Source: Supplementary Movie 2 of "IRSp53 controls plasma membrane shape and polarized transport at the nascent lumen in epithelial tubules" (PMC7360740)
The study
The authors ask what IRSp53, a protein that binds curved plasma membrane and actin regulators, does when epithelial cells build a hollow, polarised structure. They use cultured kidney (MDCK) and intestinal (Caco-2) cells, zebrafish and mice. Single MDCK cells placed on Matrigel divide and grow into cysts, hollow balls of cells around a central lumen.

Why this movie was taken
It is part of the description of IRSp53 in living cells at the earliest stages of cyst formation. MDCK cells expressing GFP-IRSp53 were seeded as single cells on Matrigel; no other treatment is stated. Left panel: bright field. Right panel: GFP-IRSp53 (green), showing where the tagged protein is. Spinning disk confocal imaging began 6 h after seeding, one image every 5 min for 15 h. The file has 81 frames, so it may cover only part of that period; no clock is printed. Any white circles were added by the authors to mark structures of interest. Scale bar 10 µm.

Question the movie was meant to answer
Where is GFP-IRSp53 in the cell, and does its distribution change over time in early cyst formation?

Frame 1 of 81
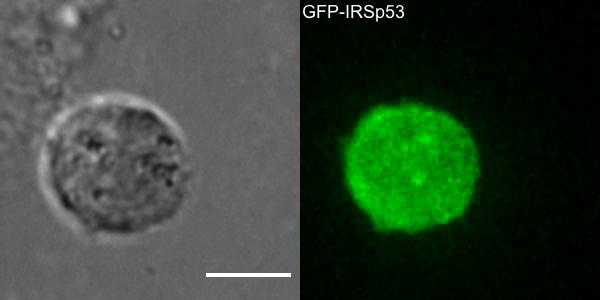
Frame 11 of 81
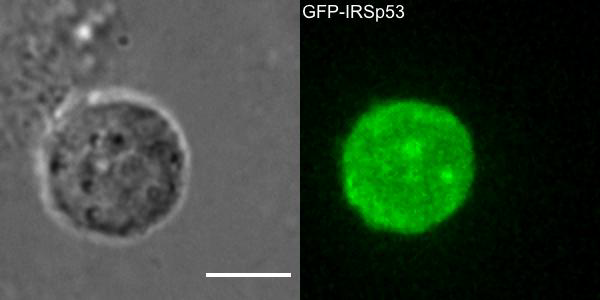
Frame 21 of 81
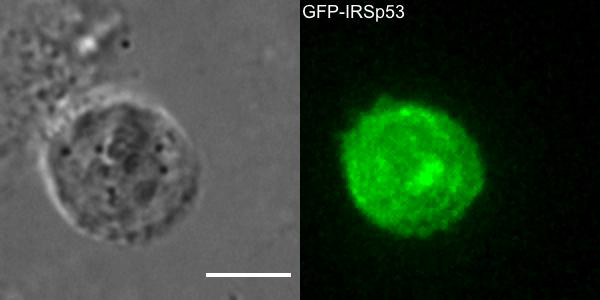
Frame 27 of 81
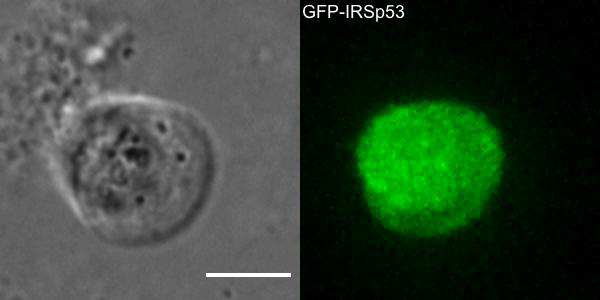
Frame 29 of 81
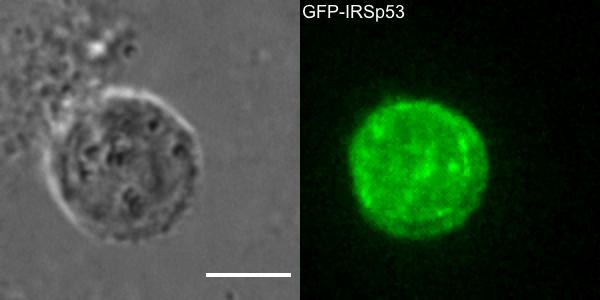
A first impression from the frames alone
A weak IRSp53 edge bias keeps returning to the same flank for about 5 h before division. Frame by frame, the edge enrichment looked as if it shifted. In order, the same flank is among the brightest edge segments in most frames shown: 1, 3, 5, 7, 21, 26, 29, 30, 33, 37, 44, 46, 51-55 and again 62. Other edges brighten only occasionally. This suggests a single cell without a junction keeps a standing cortical cue, such as an adhesion site, a phosphoinositide-rich domain or an actin-rich rear. The flank ends near the outer, blebbing end of the larger daughter, away from the new contact, so this bias does not simply predict the lumen site. Signal drops at rounding, as a matrix-adhesion cue would. The identity of the cue is a guess; the recurrence is visible but faint.

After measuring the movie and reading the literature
One cell keeps a slightly brighter side
In one filmed kidney cell, one side stays slightly brighter for the protein IRSp53 for about four hours before division, but the brightness reaches about 3-4 micrometres into the cell, so this movie cannot tell a membrane patch from an off-centre cell interior or a tilted edge.

What is missing first: this movie has no cytosolic, membrane or nuclear marker, so the test that would separate a membrane patch from cell shape or interior cannot be run. Everything below rests on one cell.

Single cyst-forming MDCK cells are described as nonpolarised, with the first symmetry break at division. A lasting IRSp53 patch before that would matter. The recurrence itself is real. Measured by angle just inside the edge, the lower-left flank is brightest in 38 of 62 frames, and in 27-33 of the first 51 depending on the mask. Random rotation of blocks up to 17 frames long does not reproduce it.

The timing needs narrowing. The bias is steady to about frame 51, about 4.2 h, and then intermittent: it leads again in frames 57, 58 and 63 but not in 52-55 or 62. The main fall precedes rounding by about 20 frames, so the reader's link to rounding fails.

Where the signal sits is mixed. Its excess peaks about 1 um under the edge, which favours an edge structure, but half of it is still there at 2.8 um and it vanishes only by 4.7 um, deeper than the visible junction line is wide. That favours a lobe of GFP-rich interior, perhaps opposite an off-centre nucleus. Correction for the interior gives answers that depend on method. The subcortical layer explains 49-60% of rim variance with tighter masks but 14% with a looser one; the deeper layer explains only 20% and leaves two thirds of the excess. The usual residual is about 5%; it passes block tests of 5 and 10 frames, not 17. Edge steepness absorbs it, but circularly.

Other movies give no support: 0 of 2. In Movie 1 the bright edge follows the cytoplasm side of a visible nuclear void; Movie 3 has no lasting raw bias. An injection test shows Movie 3 would reveal a 15% patch but not a 5% one.

The paper's text does not mention the flank. Its Fig. 4a, however, shows one of five fixed single cells with a brighter cortex on one side in both IRSp53 and F-actin (by eye). So one-sided cortical IRSp53 may occur; whether it lasts is untested. Off-centre interiors are also ordinary in these cells.

I therefore confirm a bright flank in one cell, narrow its duration, and leave the cause open: interior about 55%, edge geometry 20%, true cortical patch 20%.

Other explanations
1. Real one-sided cortical IRSp53, about 20%. For: the near-edge maximum; residual p 0.0006 and 0.0042 (blocks 5, 10, mask 0.9); in 24-frame windows the residual peaks at 210 deg in 3 of 4 (p 0.005-0.019), not in frames 1-24 (p = 0.22); by eye, one fixed single cell in Fig. 4a has a brighter lower-left cortex that F-actin shares. Against: p 0.067 with 17-frame blocks and 0.19 with the loose mask; 0 of 2 other movies, though these cannot exclude 5%; main loss about 20 frames before rounding; no marker.
2. Edge geometry (steeper or better-focused wall), about 20%. For: edge steepness is greatest at 210 deg (1.18) and absorbs the residual. Against: steepness rises with brightness, so that test is circular; focus does not clearly track the bias (rho -0.23, p = 0.07).
3. Illumination or camera gradient, about 3%. Against: background 11.4 at 210 deg, range 10.5-13.9.
4. Chance, about 2%. Against: block tests of the raw bias.

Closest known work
PMC7360740 (opened; nearest): same cells and tag. Same: Fig. 4a shows one fixed single cell with one-sided edge IRSp53 and F-actin, unremarked. Left as new: only that a flank can stay at one angle for about 4 h in one live cell.
PMC13553070 (opened, passages): Gp135 clusters around the interphase centrosome in single MDCK cells and disperses at metaphase. Same: off-centre interior before division. Differs: another protein, fixed, no edge profile.
PMC4822036 (opened, passages): live PODXL from one to two cells; no IRSp53 edge bias in what I read.
PMC9875620 (opened, passages): one-sided RGD polarises membrane tension in single mesenchymal stem cells; Cdc42 mediates the response. Differs: no IRSp53.
PMC6345628 (opened, passages): BAIAP2 at filopodia tips, not a broad flank.
PMC4634128 (abstract only): curvature sensing; no cell flank.

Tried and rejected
Background gradient: not higher at 210 deg. Duplicates: none. White circle: masked, and frames 1-8 dropped. Mask and centre: seven variants agree on the raw bias, but the residual depends on the mask. Simple rim-minus-subcortical difference: does not peak at 210 deg. Edge steepness: circular, not used as proof. Focus: rho -0.23, p = 0.07. Cell rear: cell and debris both drift right, so rear polarity cannot be claimed. First-version statement that the bias is lost after frame 51: corrected to intermittent. First-version statement that the interior explains about half: true only for the tighter masks.

